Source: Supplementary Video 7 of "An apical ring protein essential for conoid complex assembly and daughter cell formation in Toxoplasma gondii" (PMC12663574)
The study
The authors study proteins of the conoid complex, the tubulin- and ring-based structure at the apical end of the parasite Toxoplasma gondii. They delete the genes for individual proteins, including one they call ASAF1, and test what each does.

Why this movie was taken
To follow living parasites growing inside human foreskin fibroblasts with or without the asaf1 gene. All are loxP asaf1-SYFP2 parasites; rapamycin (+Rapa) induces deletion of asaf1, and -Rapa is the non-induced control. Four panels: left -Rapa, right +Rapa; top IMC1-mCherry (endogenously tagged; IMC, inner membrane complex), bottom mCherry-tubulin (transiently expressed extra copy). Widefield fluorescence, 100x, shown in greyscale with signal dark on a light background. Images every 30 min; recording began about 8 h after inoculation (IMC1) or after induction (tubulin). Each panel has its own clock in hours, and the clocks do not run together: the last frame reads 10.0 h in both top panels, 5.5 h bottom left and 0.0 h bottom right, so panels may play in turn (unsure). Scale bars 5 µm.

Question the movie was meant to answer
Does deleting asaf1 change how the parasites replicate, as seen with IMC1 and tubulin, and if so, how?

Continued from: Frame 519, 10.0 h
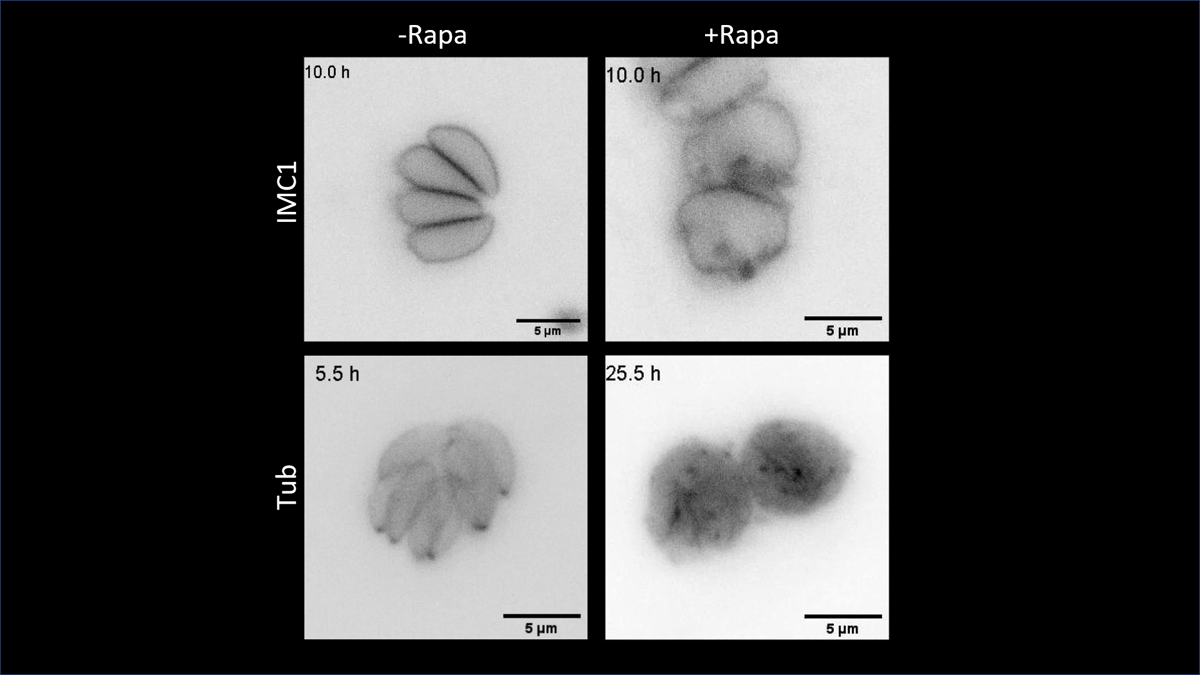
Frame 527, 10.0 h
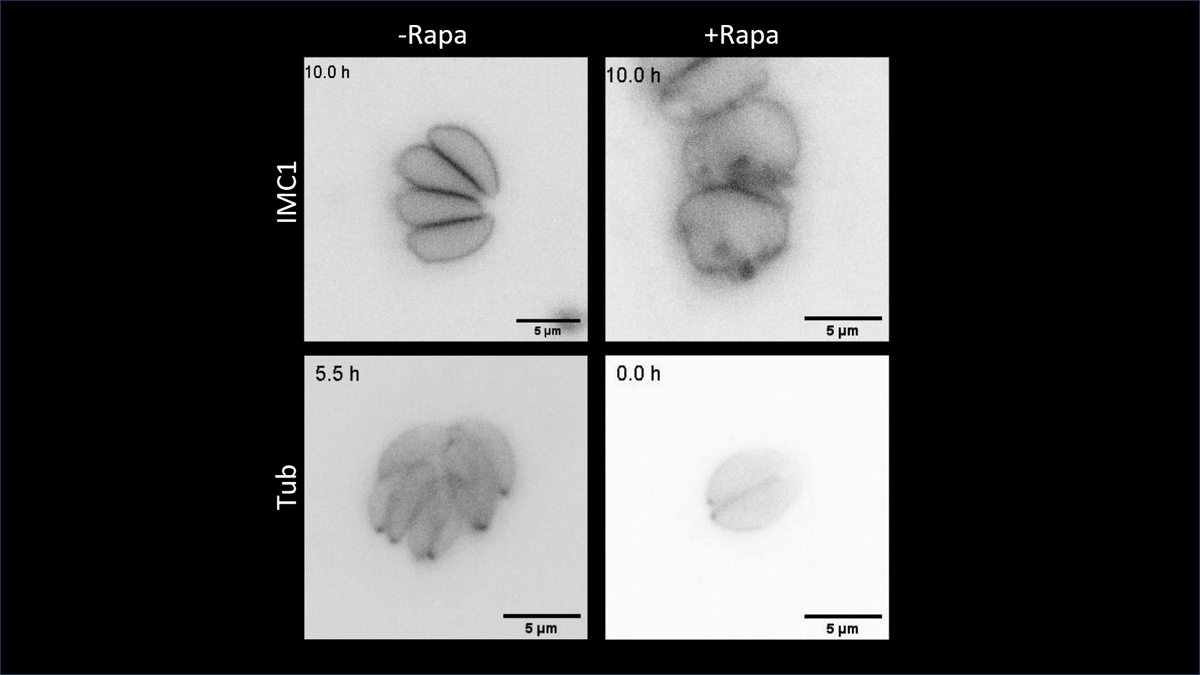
The drop to two small parasites is the induced tubulin recording restarting, not a division or loss of cells, and the other three vacuoles stay at their last frames. The return exposes the whole 25.5 h outcome: induced parasites grew and accumulated tubulin but never multiplied. They began as two slim, aligned cells sharing a straight border, with neighbouring conoid spots at one end and no internal foci. They ended as two rounded cells, each more than twice as wide, with much stronger signal and disordered internal polymers.

The mother conoids, clear early on, are no longer obvious at 25.5 h, and the cells are no longer aligned, so the mothers probably lost shape and polarity too, although focus could hide the conoids. A control vacuole produced emerging daughters in 5.5 h. Losing ASAF1 therefore appears to spare growth and repeated microtubule assembly but block organised daughter formation, though this is one vacuole per panel and ASAF1 itself is not shown.

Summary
*Toxoplasma* tachyzoites divide by building two daughters inside each mother on tubulin and IMC scaffolds. In the control tubulin vacuole, internal foci appear at 2.5 h, multiply by 4.0 h and form caps by 4.5 h. Those caps elongate into daughters by 5.0 h, and four mothers have emerging progeny by 5.5 h. The control IMC1 vacuole divides three times, showing one, two, four and about eight cells at 0.0, 4.0, 8.5 and 12.5 h. Each step splits the existing cells without changing total IMC1, which then about doubles over roughly 2 h. Dense maternal cortex is shed at 8.0 and 12.5 h.

The induced parasites start as smooth pairs. IMC1 clumps appear by 3.0 h, and partitions and aggregates accumulate from 7.5 h. By 14.5 h the swollen cells hold curved partitions and ring-like cortex, but no recognisable daughters. In the induced tubulin pair, each cell has one focus at 3.0 h, several groups form by 13.0 h, and one cell holds about seven by 23.5 h. Each time the foci give way to patches, bars or lines, some lasting hours, and the cells, though much enlarged, remain two.

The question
Yes: in these vacuoles, deleting asaf1 lets parasites grow and repeatedly start division, but they assemble no ordered daughters and do not multiply. The movie answers whether replication changes clearly, and how only partly. Control IMC1 at 11.5 and 14.5 h shows separate, evenly outlined cells, whereas induced IMC1 shows clumps, folds and partitions at 4.5, 10.0 and 14.5 h. Control tubulin forms caps at 4.5 h and emerging daughters at 5.5 h; induced tubulin shows patches at 5.0 h, scattered foci at 14.5 h and lines at 20.0 h. The defect appears to lie between nucleation and cap assembly. Nuclei, centrosomes and ASAF1 are not shown here, focus shifts, and each condition rests on very few vacuoles. The study's expansion-microscopy movie (Supplementary Video 6) agrees, showing loose microtubule bundles and, in one induced cell, two separate nuclear masses.

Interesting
Foci rise from one per induced cell to about seven without division. The nuclear or centrosome cycle may run uncoupled from budding. I am moderately sure of the increase, less of its cause, since polymer fragments could look similar. Centrin, a kinetochore marker and a DNA stain in one live cell would test it.

Induced parasites make cortex on the control's schedule. Total IMC1 roughly doubles in both vacuoles at about 4–6 and 8–10 h and nearly doubles again from 12 h, with level stretches between, though only the control divides. A budding clock may keep time although each attempt fails. The 4.5 h rhythm is faster than the roughly 7 h cycle reported elsewhere (PMC4134349), and induced tubulin instead rises at 3–6, 11–15 and 23–25.5 h, so missing time points are possible. Z-stacks every 10 min, with a cell-cycle reporter in many vacuoles, would show it.

Mother conoids remain visible to about 14.5 h through failed rounds; an edge spot in one cell, probably its conoid, persists to about 21.5 h as the cells round up. Old apical complexes may be stable without new ASAF1, with cell shape failing later. Confidence is low because of focus; expansion microscopy of conoid and ring markers at fixed times, alongside ASAF1-SYFP2 levels, would help.

